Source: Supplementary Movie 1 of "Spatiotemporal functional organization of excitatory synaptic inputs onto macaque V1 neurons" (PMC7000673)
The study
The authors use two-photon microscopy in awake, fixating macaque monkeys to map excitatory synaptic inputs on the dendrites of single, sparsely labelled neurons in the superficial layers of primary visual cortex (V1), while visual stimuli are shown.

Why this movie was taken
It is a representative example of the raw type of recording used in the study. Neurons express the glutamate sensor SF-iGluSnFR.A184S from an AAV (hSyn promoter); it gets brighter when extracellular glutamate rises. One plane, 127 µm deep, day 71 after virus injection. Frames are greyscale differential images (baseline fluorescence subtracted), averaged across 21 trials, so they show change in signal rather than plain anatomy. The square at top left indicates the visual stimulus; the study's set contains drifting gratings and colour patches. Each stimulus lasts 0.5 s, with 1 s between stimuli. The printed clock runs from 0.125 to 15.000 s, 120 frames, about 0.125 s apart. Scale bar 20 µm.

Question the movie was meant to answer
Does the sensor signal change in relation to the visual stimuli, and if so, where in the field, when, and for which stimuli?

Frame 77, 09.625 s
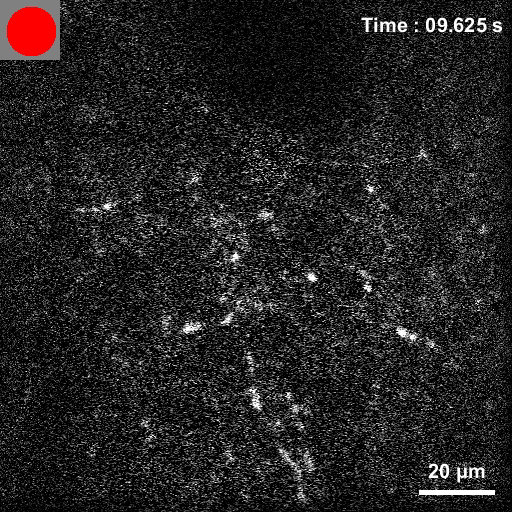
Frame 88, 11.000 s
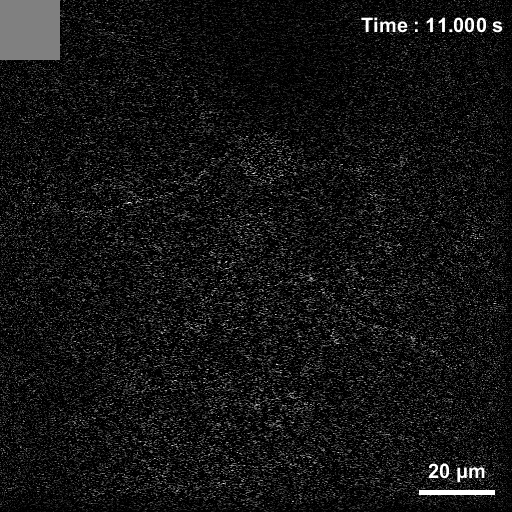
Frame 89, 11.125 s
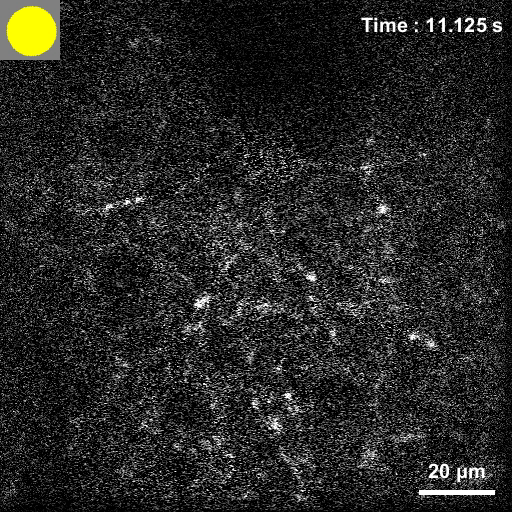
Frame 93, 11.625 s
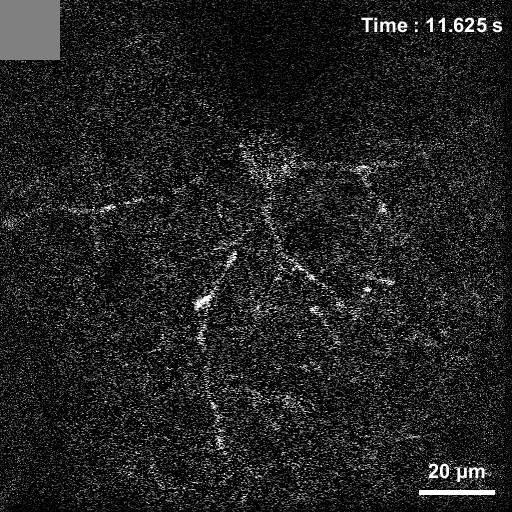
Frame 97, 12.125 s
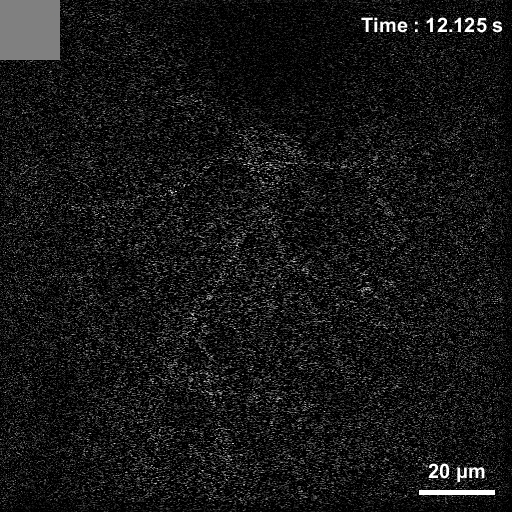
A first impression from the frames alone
An early site and a late site about 8-9 µm apart take over from each other under both red and magenta. Seen: the upper site is bright one frame after the red and magenta patches appear (frames 77, 113), then weakens while the patch is still on. The lower segment is dark or faint at onset and brighter later (frame 79 and its post-offset peak at frame 81 for red; frame 116 for magenta). What looks like the same lower segment also lights under cyan (frame 103) and late under yellow (frame 92). Notes 9 and 15 read the red case as an offset or opponent input, but under magenta the segment is already bright in the last stimulus frame, so a pure off response does not explain it. Inference: a fast transient input and a slower recurrent, feedback or S-cone-influenced input may contact the same stretch, giving a repeatable local sequence. Diffusion from the upper site is unlikely if the tissue between stays dim.

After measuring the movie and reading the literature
Brief and lasting inputs on neighbouring dendrite branches
In one monkey visual-cortex neuron, one dendrite spot lit up only briefly under two colours (red and magenta), while two other spots about 9 µm away, on a different branch and each favouring different colours, stayed lit, so the apparent hand-over is not one repeated sequence between the same two places.

What could not be tested comes first: the movie is a 21-trial average, so whether the sites are coupled trial by trial, and where their axons come from, cannot be judged. Everything below concerns one upper site and two lower spots in one neuron.

The first reader saw an upper spot flash under red and magenta and a lower spot about 9 µm away brighten later, and proposed a repeated local sequence on one dendrite. The fade is real; the repeated sequence is not.

The upper spot fades in 2 of the 3 colours that drive it. Successive frames read 236, 214, 181, 123 under red and 208, 152, 79, 62 under magenta. This survives in its little-clipped wings and is not motion; another bright spot on the same branch stays steady. It is the strongest fade of 13 brightness-matched spots under magenta, but only third of 17 under red. Under yellow the centre looks sustained, yet the wings fall by about a quarter, so the contrast between colours is weaker than it appears.

The lower "segment" is two spots. Red lights one about 1.4 µm from the one lit by magenta, yellow and cyan, far beyond the 0.12 µm registration shift. The red spot is half-maximal in its first frame and on plateau from the second; the magenta spot is already at 73%. Against this reading, the red spot does rise later than the upper site, the other lower spot climbs slowly under red to a peak at frame 81, and the red spot climbs slowly under yellow. Two bright spots respond in the frame before the icon, so claims about offset are loose by a frame.

Anatomy decides the rest. The movie mean and the authors' image of this neuron put the upper spot on the main right-hand descending dendrite and the lower pair on a separate short branch. On my overlay of the authors' colour map they fall on or beside differently tuned inputs.

The best explanation is independent inputs with different tuning and duration. Luminance and receptive-field position may contribute: the colours appear not to have been equiluminant in this monkey, and nearby inputs can have different receptive fields.

The paper reports neighbour diversity and pooled latency; input-level duration was not found there. Stimulus- and site-dependent glutamate dynamics are known from olfactory and starburst dendrites. Movie 2 gives 1 fading response of 58. What is left is a modest example, worth single-trial, unclipped recording.

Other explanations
1. Repeated fast-then-recurrent/feedback sequence at the same two places: about 3%. For: Lb-red rises later than U. Against: different branches, different lower spot per colour, lower spots mostly sustained. Single-trial coupling and origin untested.
2. Off or opponent response: under 5% for Lb-red and La-magenta; not excluded for weak La-red, because the icon is loose by up to one frame.
3. Glutamate diffusion or sensor spread from U: about 3%; gap slightly above surround under red (by about 8-18 units), near surround under magenta.
4. Focus or lateral motion: about 4%; shifts within a stimulus 0.5 px or less, between stimuli 0.45 px or less, spot D sustained. Local tilt in depth not excluded.
5. Clipping: cannot create the red and magenta fades (they survive in the wings) but exaggerates the yellow plateau.
6. Noise: under 2% for U's fade; plausible for the one-frame 30° grating response.
7. Luminance or receptive-field position rather than hue sets the durations: compatible with the best explanation, untested.
8. Two overlapping inputs at U rather than one: unresolved. Early centroids agree within about 1.5 px, but under magenta the residual moves about 2 µm, to near (318,282), by the fourth frame, which favours a second weak source or noise.

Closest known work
Nearest, opened: PMC8059884 (passages): iGluSnFR.A184S on mitral/tufted dendrites; the same glomerulus shows distinct dynamics for different odorants. Same: glutamate-input duration and latency depend on site and stimulus. Differs: mouse olfactory bulb, glomerular scale.
PMC9674338 (opened, passages): iGluSnFR along single starburst dendrites, sustained proximally, transient distally. Differs: mouse retina, ordered gradient.
PMC7000673 (source, opened): same neuron and differently tuned neighbouring ROIs; input-level duration not reported in what was read.
PMC8755737 (opened, passages): macaque V1 neurons give transient or late-rising surface-luminance responses; spiking, not dendritic input.
Left as new: only the example itself, one brief and two sustained input spots on a macaque V1 basal tree.
PMC12721711, PMC4669454, PMC8219838: search openings only, not opened.

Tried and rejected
Same-dendrite sequence: rejected by anatomy. A least-cost path of 9.1 µm between U and the lower spot merely crossed dim tissue and is not a dendritic distance. A larger 4-px ROI mixed La and Lb and was replaced by 3-px ROIs. A low-threshold survey (1,962 spots, hundreds of early-late pairs, dominated by weak neuropil and noise) was not used for frequency; it does show that early-late neighbours are easy to find by chance. "Yellow is fully sustained at U" was withdrawn after the wing check. "U's fade is unusual" was narrowed to magenta, since under red it ranks 3rd of 17. Single-trial traces: not available.

